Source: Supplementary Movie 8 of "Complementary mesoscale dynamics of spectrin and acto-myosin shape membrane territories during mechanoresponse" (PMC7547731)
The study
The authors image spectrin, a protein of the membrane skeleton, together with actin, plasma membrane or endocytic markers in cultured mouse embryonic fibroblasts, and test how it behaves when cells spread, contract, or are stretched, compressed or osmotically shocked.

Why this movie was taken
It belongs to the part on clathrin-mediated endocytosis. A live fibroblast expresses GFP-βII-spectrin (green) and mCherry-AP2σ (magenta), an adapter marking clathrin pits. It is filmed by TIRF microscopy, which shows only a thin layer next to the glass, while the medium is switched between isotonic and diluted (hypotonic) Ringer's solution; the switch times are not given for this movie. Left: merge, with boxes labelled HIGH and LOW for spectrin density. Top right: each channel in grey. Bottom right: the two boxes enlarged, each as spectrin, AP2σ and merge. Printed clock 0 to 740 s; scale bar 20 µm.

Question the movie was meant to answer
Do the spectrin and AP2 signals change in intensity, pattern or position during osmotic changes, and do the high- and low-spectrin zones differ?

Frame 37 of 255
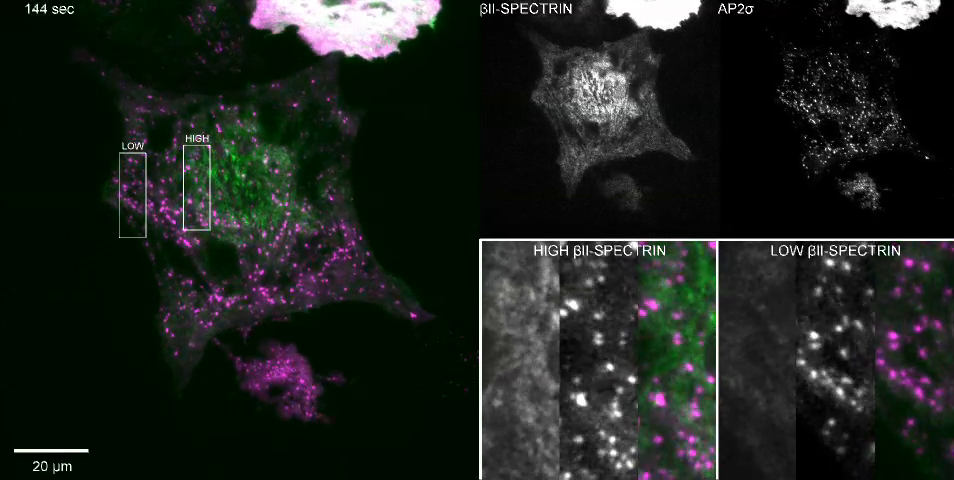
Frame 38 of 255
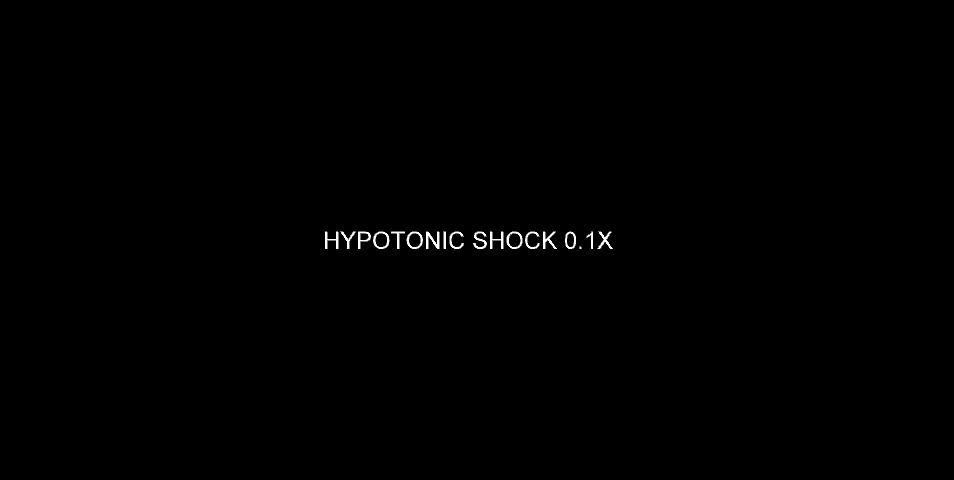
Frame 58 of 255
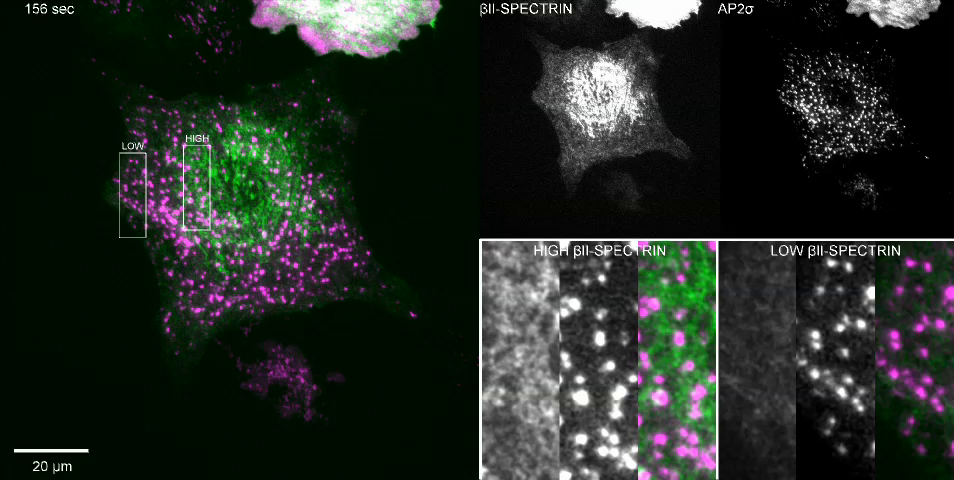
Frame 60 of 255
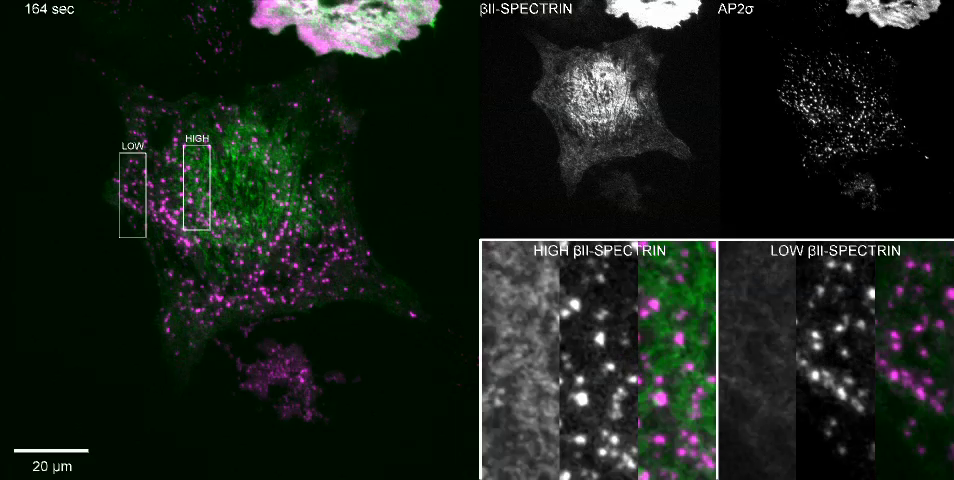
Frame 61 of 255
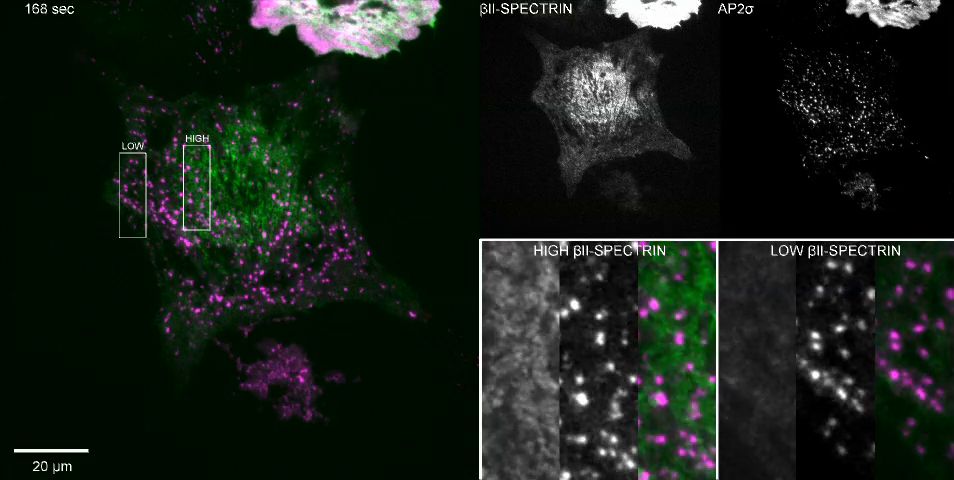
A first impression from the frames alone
Each dilution gives a brief joint central rise and edge loss of spectrin and AP2, gone within about 12 s. Seen: at the first view after each dilution, βII-spectrin (about 60%) and AP2σ (about 30%, then 20%) rise together in the centre while the corners and the neighbouring patch fade. The excess then falls within about 12 s although the medium stays diluted. Each return gives a weaker opposite change. Known: TIRF signal depends steeply on membrane height. Inference: swelling presses the central membrane onto the glass and lifts the margins, then the membrane relaxes long before the medium is restored. A signal that peaks and decays under constant load could be misread as protein recruitment followed by release. The fast relaxation itself is unexplained: pressure evening out, cell-body rise or cortical contraction are all possible.

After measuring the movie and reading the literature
Dilution briefly fills dark pockets beneath a cell
In one fibroblast, each of two dilutions of the medium made dark pockets on the underside light up in two different labelled proteins and go dark again within about 40 seconds, which is more likely to be the membrane briefly touching the glass than the proteins being recruited, though membrane height was not measured.

First, what is missing: this movie has no membrane marker, height measurement or fixed-cell exchange, so no test here can prove that the membrane moved. It is one cell shocked twice, and the 12-16 s around each switch are not shown.

When the medium is diluted tenfold, the centre brightens in spectrin and AP2 at the first visible frame and then fades. Central spectrin reaches 1.62 and AP2 1.26 of the pre-shock level; the second dilution repeats this from a lower base. Decay constants for the whole cell are 6-7 s, then 8-11 s.

The strongest clue is in dark pockets on the underside. At the first dilution 9 of 9 pockets, and at the second 10 of 10, rise more than the rest of the interior in both channels, by 2.2- to 12.3-fold in spectrin against about 1.6-fold elsewhere. All fall back to or below their earlier spectrin level under continuing dilution, but not within 12 s: 9 of 9 by 40 s and 10 of 10 by 32 s. Swelling that presses raised membrane onto the glass, then lets go, explains this more simply than recruitment. Supplementary Fig. 7A shows similar filling with a membrane marker in another cell at milder dilution, and PMC4490354 describes immediate collapse of ventral dilations on dilution, although there the collapsed sites stayed bright. The cause of the recoil is untested.

The edge part needs correction. All 4 corners stay below their pre-shock level to the end of both dilutions. At the first shock outer pits keep 0.88 of their brightness while haze drops to 0.14, which favours loss of diffuse label over margin lift. The second shock is ambiguous (0.64, interval 0.54-1.07), and outer pits brighten on return, so some lift is possible.

Focus counts partly against the reading: pits become sharper at the first dilution and first return. But they stay sharp while the surge decays, the second surge comes without a step, and the first return sharpens without a surge. Clipping and saturation distort the sizes.

The source paper already states and plots the brief AP2 rise (Fig. 8g), probably from this cell. It calls spectrin only decreased. The spectrin surge and the refilling and reopening of pockets were not found in the text, figures and review passages read. What remains is mainly a caution: early TIRF peaks under dilution should be divided by a membrane signal before being read as recruitment. The reopening of pockets under sustained dilution is a small lead from one cell.

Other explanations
1. Recruitment then release of both proteins: about 12%. For: non-pocket interior also rises x1.6, and pits x1.45-1.72. Against: two proteins with similar decay; strongest rise in dark pockets. Not excluded without a membrane marker in this cell.
2. Refocus or illumination change at the exchange as the main cause: about 8%. For: pit width falls at shock 1, 3.46 (3.36-3.53) to 3.26 (3.09-3.35) px, and at return 1, 3.58 to 3.23, so the image was sharper after some switches; this can sharpen pits and remove some haze. Against: width stays low (3.17) while the surge decays; no step at shock 2 (3.84 to 3.79), where the surge repeats; return 1 sharpened without a surge. Defocus should not fill pockets of 300-1100 px, roughly 7-14 um across at about 0.43 um per px (inference).
3. Display scaling, saturation, codec: below 5% as cause; does distort sizes. Merge and grey panels agree, and centre and corners move oppositely.
4. Bleaching: accounts at most for the slow downward trend, not the peak.

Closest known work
Nearest: PMC4490354 (opened, passages): re-applied hypo-osmotic medium immediately collapses ventral dilations in adherent cells. Same: dilution closes ventral pockets. Differs: its pockets form on isotonic return, and collapsed sites stay bright; reopening under sustained dilution was not seen in the passages read. Left as possibly new: that reopening, and the early spectrin surge.
PMC7547731 (source; text passages, Figs 8 and 9, Supplementary Fig. 7): same AP2 transient, plotted; no pockets or spectrin surge described.
PMC11231315 (opened, passages): on 0.5x medium spectrin cluster area falls sharply to equilibrium, partly re-forming on return; no early rise described there.
PMC8649806 (opened, passages): seconds-scale swelling of HeLa cells by fluid redistribution; thickness plateau, no ventral recoil.
PMC10579240 (opened, passages): traction changes with swelling and recovery; no ventral height.
PMC5856840, PMC4346611: seen as search openings only.

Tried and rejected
Results against or not helping the reading: (a) my earlier view that pit width showed no step was wrong for shock 1 and return 1; (b) pocket reopening is slower than first estimated, only 4 of 9 and 1 of 10 by 12 s; (c) sign alone is a weak pocket test: 8 of 9 pockets exceed the rest by a trivial amount at undisturbed frame 37, so size (x2.2 or more) carries the claim; (d) at frame 92 the pockets' spectrin is still below the pre-shock level in 9 of 9, but 3 of 9 are above the rest of the cell, so relative contrast is not fully restored in all; (e) pocket overlap after shock 2 is only 0.41-0.44 with frame 34; (f) edge pits in shock 2 may fall (0.64), and edge pits rise on return (1.51 and 1.56), which partly favours margin lift; (g) soluble and membrane signals cannot be separated here.
Rejected: lateral drift; regression to the mean (pockets set from earlier frames).
Controls: Movie 4 showed no central surge at first view after latrunculin addition (1.00), latrunculin washout (0.97) or blebbistatin washout (0.81), but gaps are 35-204 s and drugs act, and the blebbistatin-addition measurement failed because title cards entered its baseline. Movie 7 compression brightens central spectrin (182 to 205 at compression 4, then about 193 in the hold) with partly saturated display: an analogue, not a repeat.

